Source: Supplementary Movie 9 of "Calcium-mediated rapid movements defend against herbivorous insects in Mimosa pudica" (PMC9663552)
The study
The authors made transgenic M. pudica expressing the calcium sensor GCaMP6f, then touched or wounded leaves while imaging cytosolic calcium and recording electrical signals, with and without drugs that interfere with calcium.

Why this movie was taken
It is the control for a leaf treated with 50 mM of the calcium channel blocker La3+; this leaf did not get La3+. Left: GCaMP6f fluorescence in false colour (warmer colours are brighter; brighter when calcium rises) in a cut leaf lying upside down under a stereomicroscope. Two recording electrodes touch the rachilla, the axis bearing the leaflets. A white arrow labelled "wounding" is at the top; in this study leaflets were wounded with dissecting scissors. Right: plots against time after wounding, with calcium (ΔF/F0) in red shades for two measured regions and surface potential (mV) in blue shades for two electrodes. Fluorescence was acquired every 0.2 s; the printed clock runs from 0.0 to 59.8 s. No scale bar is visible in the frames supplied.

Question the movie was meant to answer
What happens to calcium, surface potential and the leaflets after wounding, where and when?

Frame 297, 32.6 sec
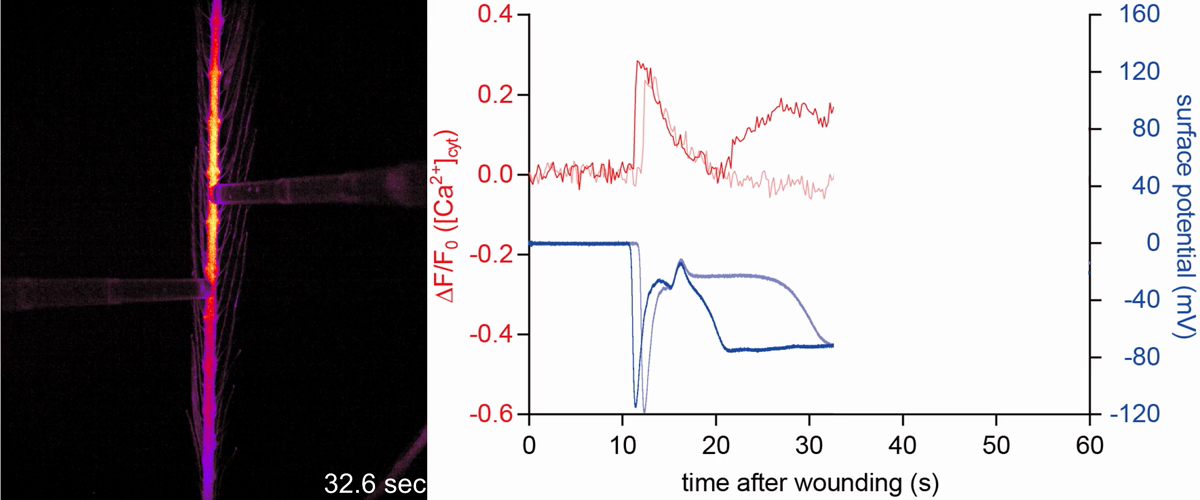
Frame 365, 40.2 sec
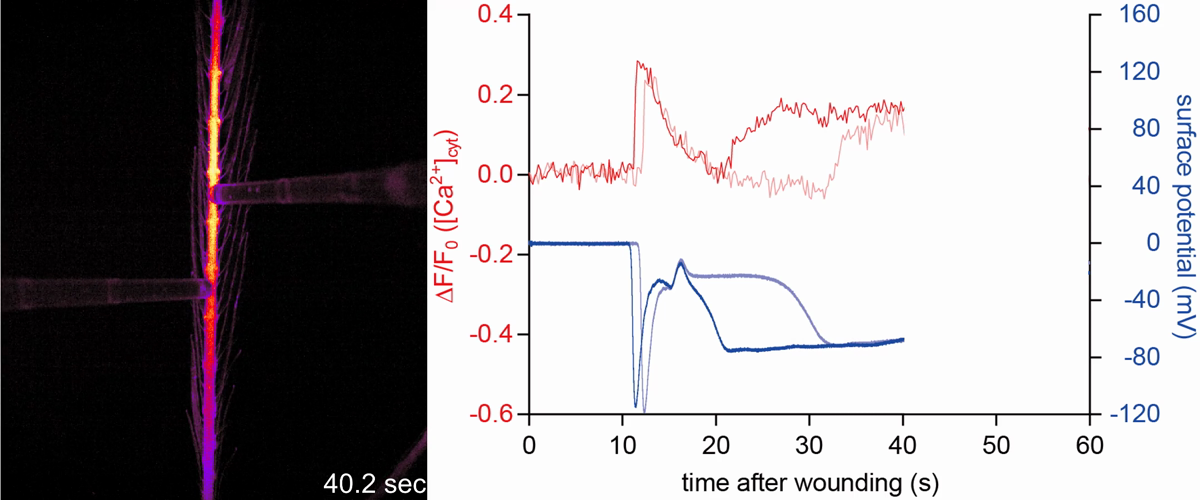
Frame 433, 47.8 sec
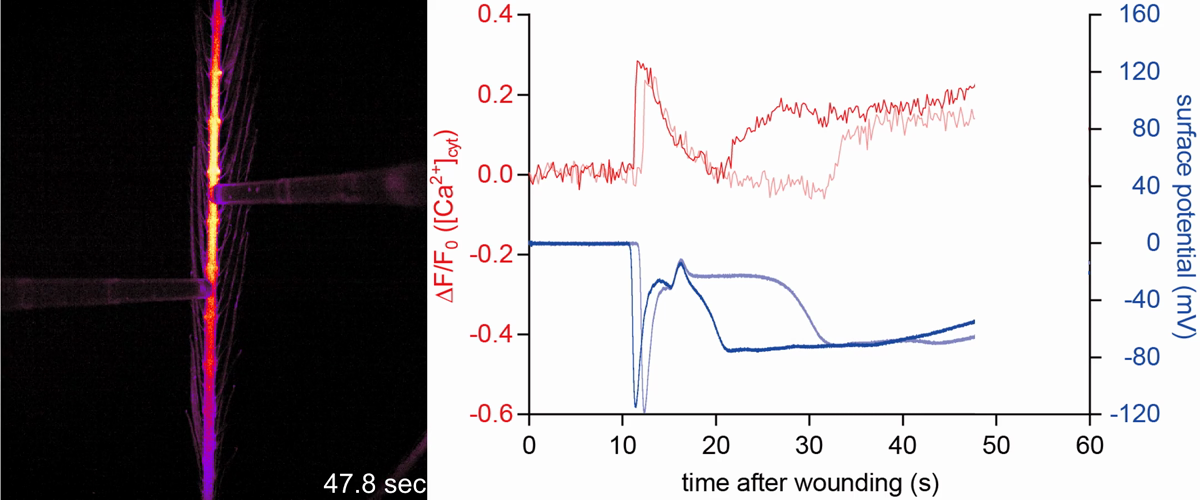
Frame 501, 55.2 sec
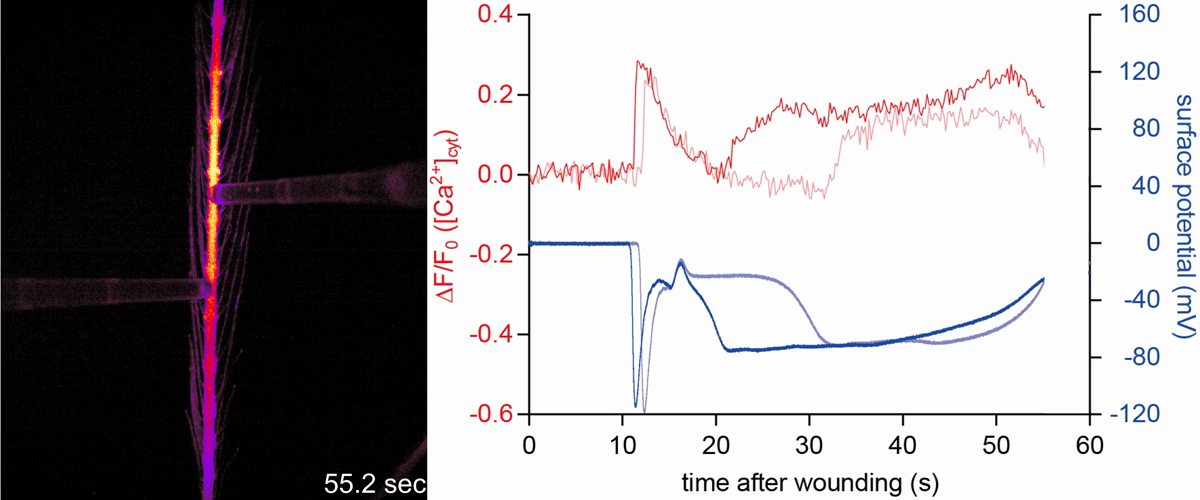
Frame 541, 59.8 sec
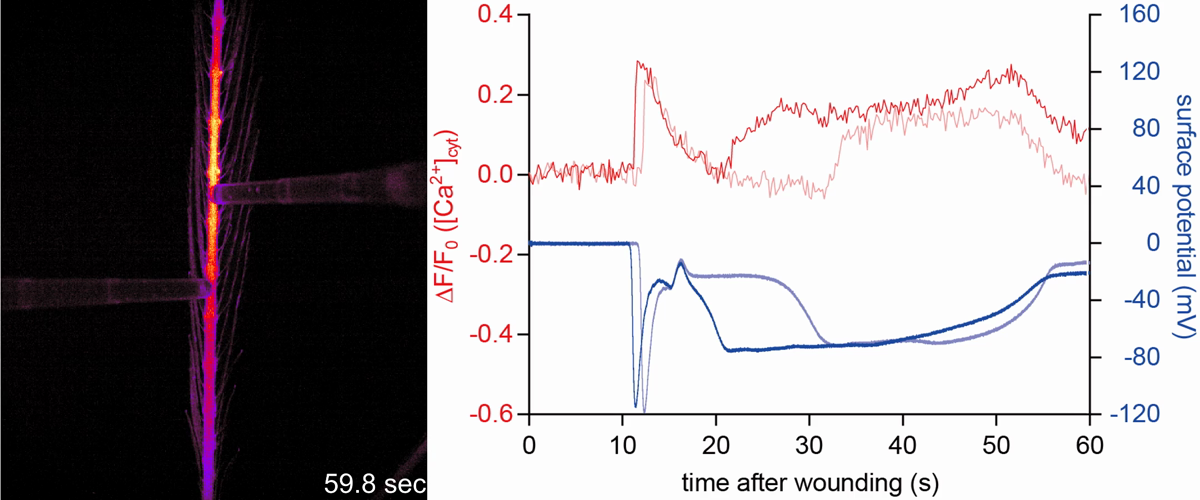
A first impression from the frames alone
The slow response ends almost together along the axis, not in the order it began. Seen: the slow voltage falls start about 10 s apart, yet both recoveries level off near 57 s, and the second electrode overtakes the first. Slow calcium is lost from both ends of the raised zone at about 52 to 53 s and last around the electrodes, so the tissue stayed raised for very different times. Inference: a fixed local recovery timer would have recovery retrace the travelling order. A shared ending suggests that the driving wound signal stopped everywhere at once, for example through xylem pressure relaxing or supply running out, or that an inhibitory or electrical influence spread quickly along the axis. A reference shift could shape the voltage but not the calcium.

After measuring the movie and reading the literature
Slow wound wave starts staggered, ends nearly together
In one wounded sensitive-plant leaf the slow calcium wave took about 20 seconds to creep down the leaf axis, but calcium then began falling everywhere within about 3 seconds, so tissue farther away was active for a much shorter time.

What cannot be tested here comes first: nothing in these movies measures pressure, flow or a wound chemical, and recordings stop at 60 s. The out-of-order calcium ending is seen in 1 of 3 leaves with a long movie.

After a leaflet is cut, Mimosa sends a fast action potential along the rachilla and then a slow variation potential, each with a calcium rise. The reader noticed that the slow phase starts in sequence but seems to finish together. The pixels bear this out for this leaf.

In a kymograph the slow calcium wave is a slowing diagonal front. Below the first electrode its half-rise moves from 23.9 to 44.5 s, while the half-fall lies between 52.8 and 55.6 s. Time spent raised shrinks from about 31 s to under 10 s. Calcium goes first at both ends, at 52-53 s, and mostly last around the electrodes, at 55-56 s. This is not the microscope: unresponsive rachilla loses about 1%, electrodes 2%, responding rachilla 7-15%; nothing shifts or defocuses, and a lanthanum-treated leaf stays flat. A neighbouring pinna also dims by 8%, continuing a fade that began earlier.

Three findings narrow the claim. "Together" describes the start and middle of the fall; near tissue was still partly raised at the end. Half-recovery of voltage keeps the travelling order, about 50 then 53-54 s, and both channels share features expected of a common bath reference. And the first electrode recovers voltage for over ten seconds while its calcium still climbs.

In Movies 8 and 10 calcium recovery runs roughly outward from the wound and is clipped. Supplementary Figs 4b, 15c and 11d also end in travelling order. Endings closer together than onsets do appear, by eye, in Supplementary Figs 11a, 14a and 16b.

My preferred reading, about 45%, is a transient vascular drive read against a threshold: the active zone spreads, stalls and shrinks. Published models of pressure or chemical transport are of this kind, but the passages I read deal with onset or spread. The main rival, about 30%, is that weaker drive at a distance gives a shorter local response; slow amplitude does drop with distance. Early loss at the top fits neither simply, and KCl from the electrodes could lengthen the response beside them.

The paper plots these two-site traces (Supplementary Fig. 5e) but, in what I read, does not describe the ending or map it. A limited search found no such description elsewhere. The observation is real; that the driver stopped everywhere at once is only partly supported.

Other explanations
1. Dose-dependent local duration (about 30%): weaker drive farther away gives a weaker, shorter response and similar ending times are partly coincidence. For: slow amplitude falls from 0.13 (y250) to 0.06 (y370) and 0.03 (y385); other leaves end in travelling order. Against: endings agree within 2.8 s over a 20 s onset spread. A strict fixed-duration timer is refuted in this leaf only.

2. Electrical coupling or fast repolarising influence (about 15%). For: voltages converge and turn together in Movie 9, Movie 10 and Supp Fig 11a. Against: shared voltage features need not be tissue (see 3); calcium closes from both ends over ~3 s.

3. Reference or bath shift (very likely contributes to voltage; cannot explain calcium). Reference in the bathing fluid. Both channels share a bump at ~16 s in Movie 9 and kinks at ~31, 34-36 and 51 s in Movie 10; a touched leaf keeps a similar shared offset (Fig 2i).

4. Electrode effect (about 7% as main cause): calcium lasts longest beside the KCl-filled tips. Untested and not excluded.

5. Lamp, focus, motion or bleaching (<3%): a check controls speak against it.

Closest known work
Nearest: PMC9663552 (source, opened): the same leaf's two-site plots. Left as new: the position-by-position ending and duration map of one leaf.
PMC12054841 (opened, passages read): poroelastic model with fast xylem pressure relaxation, near-simultaneous tissue swelling and limited elicitor transport; retells Malone's wheat data in which swelling starts together and equilibrates faster at distant positions. Same: one vascular event with position-dependent local kinetics. Differs: there the start is shared, here the end; no VP or calcium termination in the passages read.
PMC7919029 (opened, passages read): VP starts when a pressure integral crosses a threshold; finite duration of pressure change. Models onset, not amplitude or ending.
PMC6872641, PMC5601289 (not opened, abstracts): xylem transport of a wound chemical. A closing zone is my inference from such models.
PMC9586480 (not opened, abstract): amino-acid diffusion and bulk flow drive calcium waves.
PMC6778210 (not opened, reference title only): AHA1 controls slow wave potential duration; bears on rival 1. Slow wave duration literature was therefore not properly tested.

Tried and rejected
Illumination, focus, drift, saturation, bleaching: tested, not the cause. Fixed local timer: rejected for this leaf. Exactly simultaneous stop: rejected; closing takes ~3 s and is two-sided. General reversal of order: rejected; Movies 8 and 10 and several panels end in travelling order. Voltage convergence as independent evidence: set aside because of shared reference features. First colour-trace extraction mixed pale and dark lines; a check replaced it for voltage, and a check is used only for e1's dark calcium trace. First script failed on an import. A first pass with a free peak time gave the same pattern; rows above y~200 lack a clean separate slow onset and were used for endings only. Not done: xylem block, pressure measurement, longer recording, electrode-free comparison.

